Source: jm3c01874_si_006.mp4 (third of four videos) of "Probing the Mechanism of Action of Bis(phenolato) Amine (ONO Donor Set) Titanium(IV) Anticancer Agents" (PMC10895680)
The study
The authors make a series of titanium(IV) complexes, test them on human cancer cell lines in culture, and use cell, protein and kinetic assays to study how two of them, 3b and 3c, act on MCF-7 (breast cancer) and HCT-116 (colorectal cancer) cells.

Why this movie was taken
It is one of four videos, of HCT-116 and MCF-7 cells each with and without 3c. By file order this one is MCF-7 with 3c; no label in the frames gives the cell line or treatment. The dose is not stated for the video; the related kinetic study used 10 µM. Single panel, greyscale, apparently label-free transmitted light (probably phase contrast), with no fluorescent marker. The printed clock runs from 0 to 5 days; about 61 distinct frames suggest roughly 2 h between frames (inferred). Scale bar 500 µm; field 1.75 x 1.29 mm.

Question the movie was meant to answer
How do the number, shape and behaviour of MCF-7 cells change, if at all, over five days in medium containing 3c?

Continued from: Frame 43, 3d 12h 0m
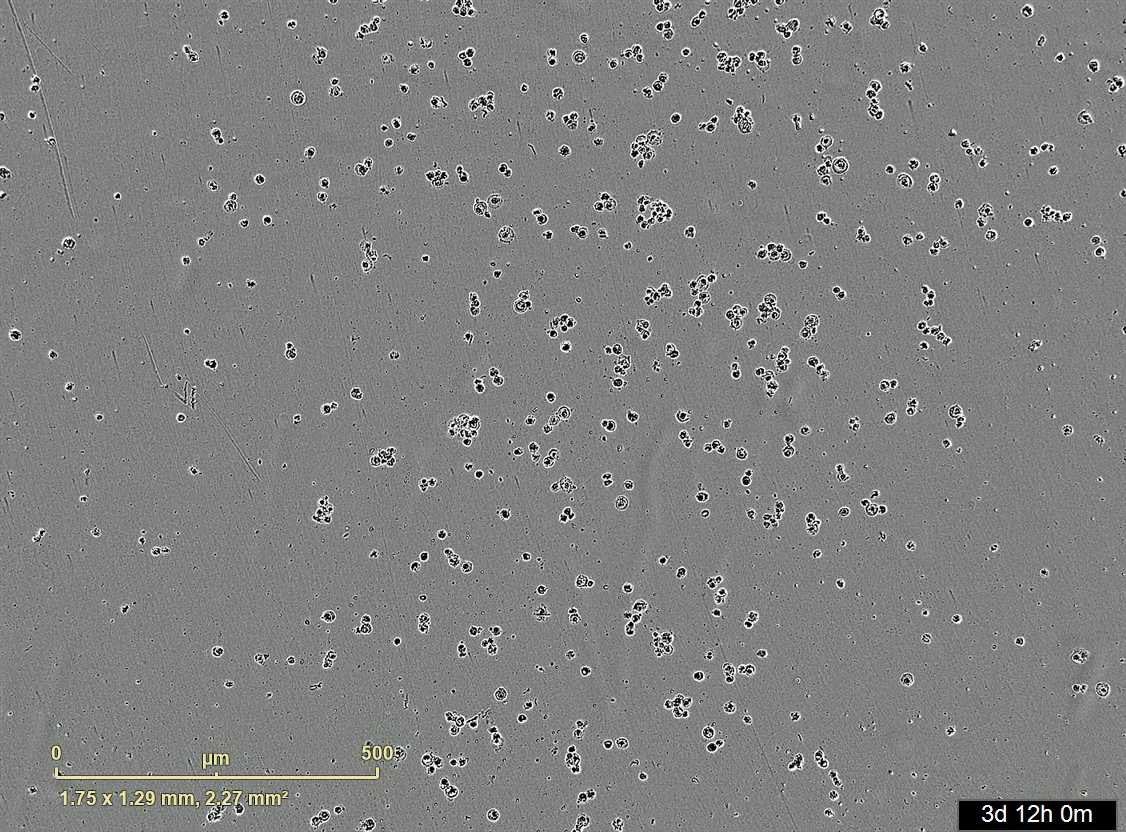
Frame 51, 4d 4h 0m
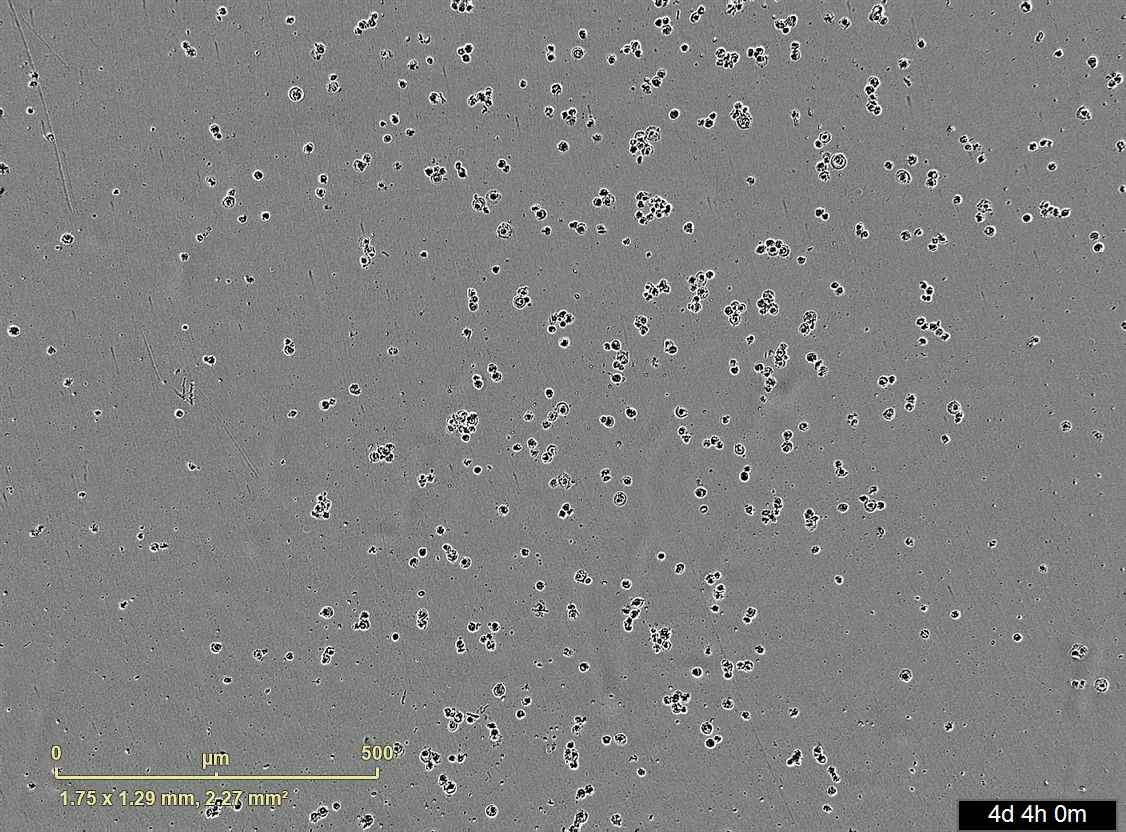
The culture remains inert for another 16 hours, and no surviving subpopulation has emerged. Single bodies, rows and clumps keep their forms and relative places once the shift shared by the whole field is discounted. The ringed doublet and the granular ghost below it are also intact, which supports these being passive shells that degrade slowly.

By now, a cell that had kept dividing through treatment could have founded a small colony of spread daughters, given the usual MCF-7 doubling time. None is visible, so any survivors here are either very few or deeply arrested.

The remains also stay put without any visible spreading. Residual adhesive proteins, retraction fibres or sticky released contents such as DNA probably hold them to the plastic and to each other, so keeping position is not a sign of life. Stillness alone still cannot prove that every dense body is dead.

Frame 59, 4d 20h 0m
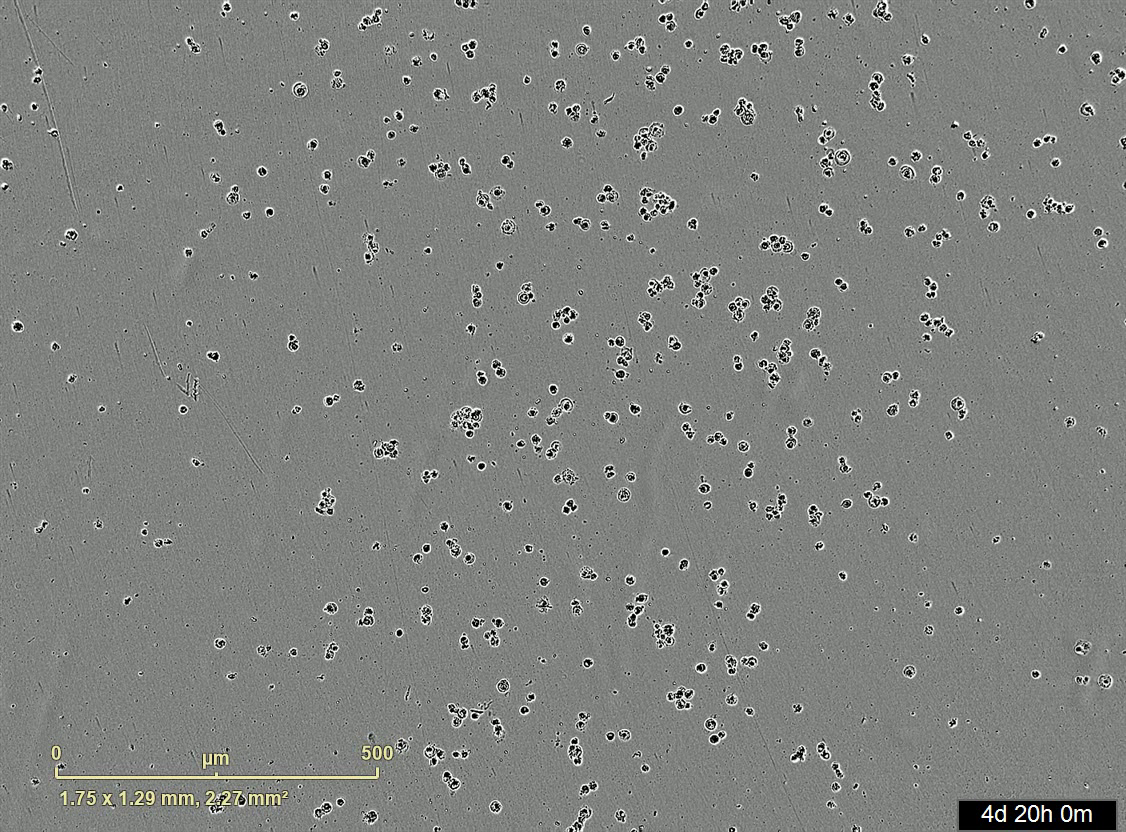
The culture has reached a nearly stable end state: the dead or deeply arrested cells do not recover over another 16 hours, and only a few are lost. Dense bodies, clumps and the ringed cells in the upper right and near the bottom keep their forms and relative places, apart from a small shift shared by the whole field. Two isolated remnants did disappear from the plastic, a granular one in the lower middle by 4d 10h and a dense one at lower right by 4d 18h, each within a frame or two. That is more like loosened bodies drifting off than slow digestion. No body flattens, sends out a process or divides.

The timing now says more than the stillness. Retraction took about eight hours, lytic swelling and collapse ran mostly from 10 h to under two days, and nothing has regrown in the three days since. That sequence fits early, irreversible injury better than slowed division, because arrested but healthy MCF-7 cells would normally stay attached and often flatten. In the paper's growing, apparently untreated movie, cells cover about four fifths of the field by this time. The contrast makes 3c the likely cause, although that movie's cell line is uncertain, and only a viability or regrowth test can exclude rare survivors.

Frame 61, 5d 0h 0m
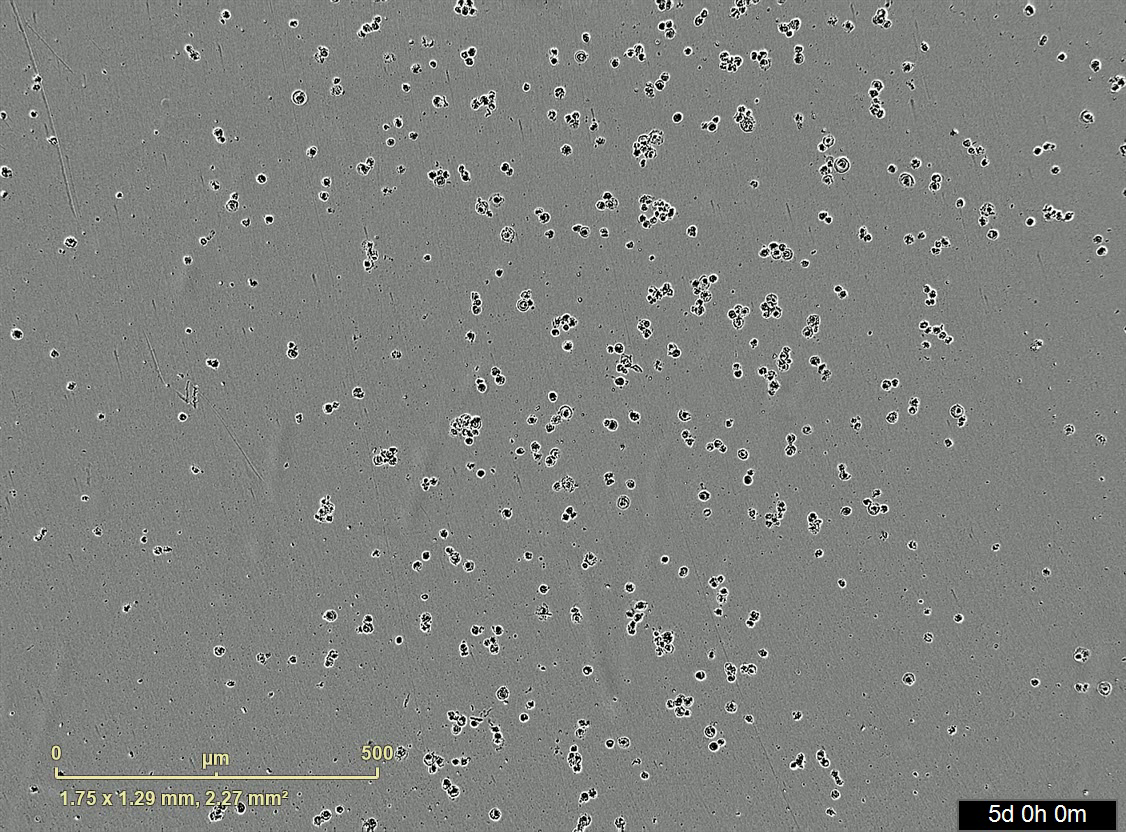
The culture ends its fifth day inert: nearly all the rounded bodies, clumps and ringed shells keep their forms and relative places over these last four hours, and none divides, flattens or extends a process.

Two objects do move, both apparently passively. An elongated fragment passes through the middle of the field and now lies against a cell cluster near the centre. It probably started near the top of the field, covering roughly 200 µm every 2 h. That is much faster than MCF-7 cells usually crawl, and it shows no spreading, so it is most likely loose debris carried by the medium. In the lower middle, a ghost with a small body attached turned and shifted about 30 µm, keeping its two parts together. Such a turn without any protrusion fits a dead remnant that has come loose.

Over five days, then, the cells retracted, many swelled and collapsed, and no visible regrowth followed. This fits cell killing by 3c better than simple growth arrest, and the paper's growing, apparently untreated movie, where cells cover most of the field by now, makes general culture failure less likely. That movie's cell line is uncertain, however, and the molecular trigger cannot be read from shape alone.

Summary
Anchored epithelial cells hold their shape by balancing substrate adhesion against actomyosin tension, and hold their volume with ion pumps and an intact membrane. Here both appear to fail in turn. At 0 h the presumed MCF-7 cells were sparse, with many spindle or star-shaped and others already round. From 2 to 8 h most anchored cells drew in their processes and rounded, probably because contraction outpaced adhesion. From about 10 h, individual cells swelled and paled, many forming clear envelopes around granular cores, then collapsed into small remnants. This probably reflects water entry followed by membrane rupture. The sequence was staggered: collapse was well under way by 18 h, and common through 1d 4h to 1d 18h. By about 2d 6h most bodies had stopped changing, but a few leaky shells went on deflating slowly. Most remnants then kept their places until 5d, while a few came loose and drifted, with no convincing division, re-spreading or crawling. Lasting loss of viability is the best reading, though no viability marker was used.

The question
The movie answers clearly what happened to shape and behaviour, and partly what happened to number and cause. Spread cells at 0 h were nearly all round by 8–10 h; swelling and collapse dominated from 10 h to 1d 18h; frames from 2d 6h to 5d show a nearly static population without colonies. Cells did not visibly multiply, although MCF-7 usually doubles every one to two days. Exact loss was not counted, because dead remnants stay in place and clumps hide members. Early, irreversible injury fits better than simple growth arrest. The comparison supports 3c as the cause: in the paper's growing, apparently untreated movie, cells cover about 7% of the field at 0 h, 17% at 2 d and 84% at 5 d. Two cautions remain. The two growing files appear to show the same recording, so no control can be assigned with confidence to this cell line, and treatment is still inferred from file order and growth.

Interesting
First, rounding precedes swelling by hours, and touching neighbours swell at different times. Adhesion may fail before osmotic control, with cell-to-cell differences in uptake or cycle stage. I am fairly sure of the sequence, less of its cause. One lytic route, cleavage of gasdermin E (DFNA5) by caspase-3, was not detected in extracts of caspase-3-deficient MCF-7 cells [PMC5216131], so if these are MCF-7 the ballooning probably has another cause. Imaging a dye-exclusion reporter with annexin V, with and without caspase, ferroptosis or necroptosis inhibitors, would separate the death routes.

Second, fine particles increase by about half in the first 2 h, peak around 1d 2h and are much sparser by 5d. They could be cell debris or hydrolysed titanium complex, which would lower the effective dose. The paper's other non-growing, presumably treated movie shows no early rise, which favours debris if the dose was the same. The change is fairly certain, though focus affects it; the identity is a guess. Cell-free medium with 3c, plus elemental analysis of the particles, would test this.

Third, shells deflate at very different rates. One cell's envelope fell from about 26 to 16 µm within 2 h, another took about a day to go from 36 to 16 µm, and a granular ghost narrowed from about 36 to 19 µm over four days. Membrane tears may empty some cells while small leaks drain others, or the residual cortex may be stiffer or cross-linked. I am confident of the slow shrinkage, not its mechanism. Actin and membrane labels, or size-graded dextrans to measure leak, would test it.

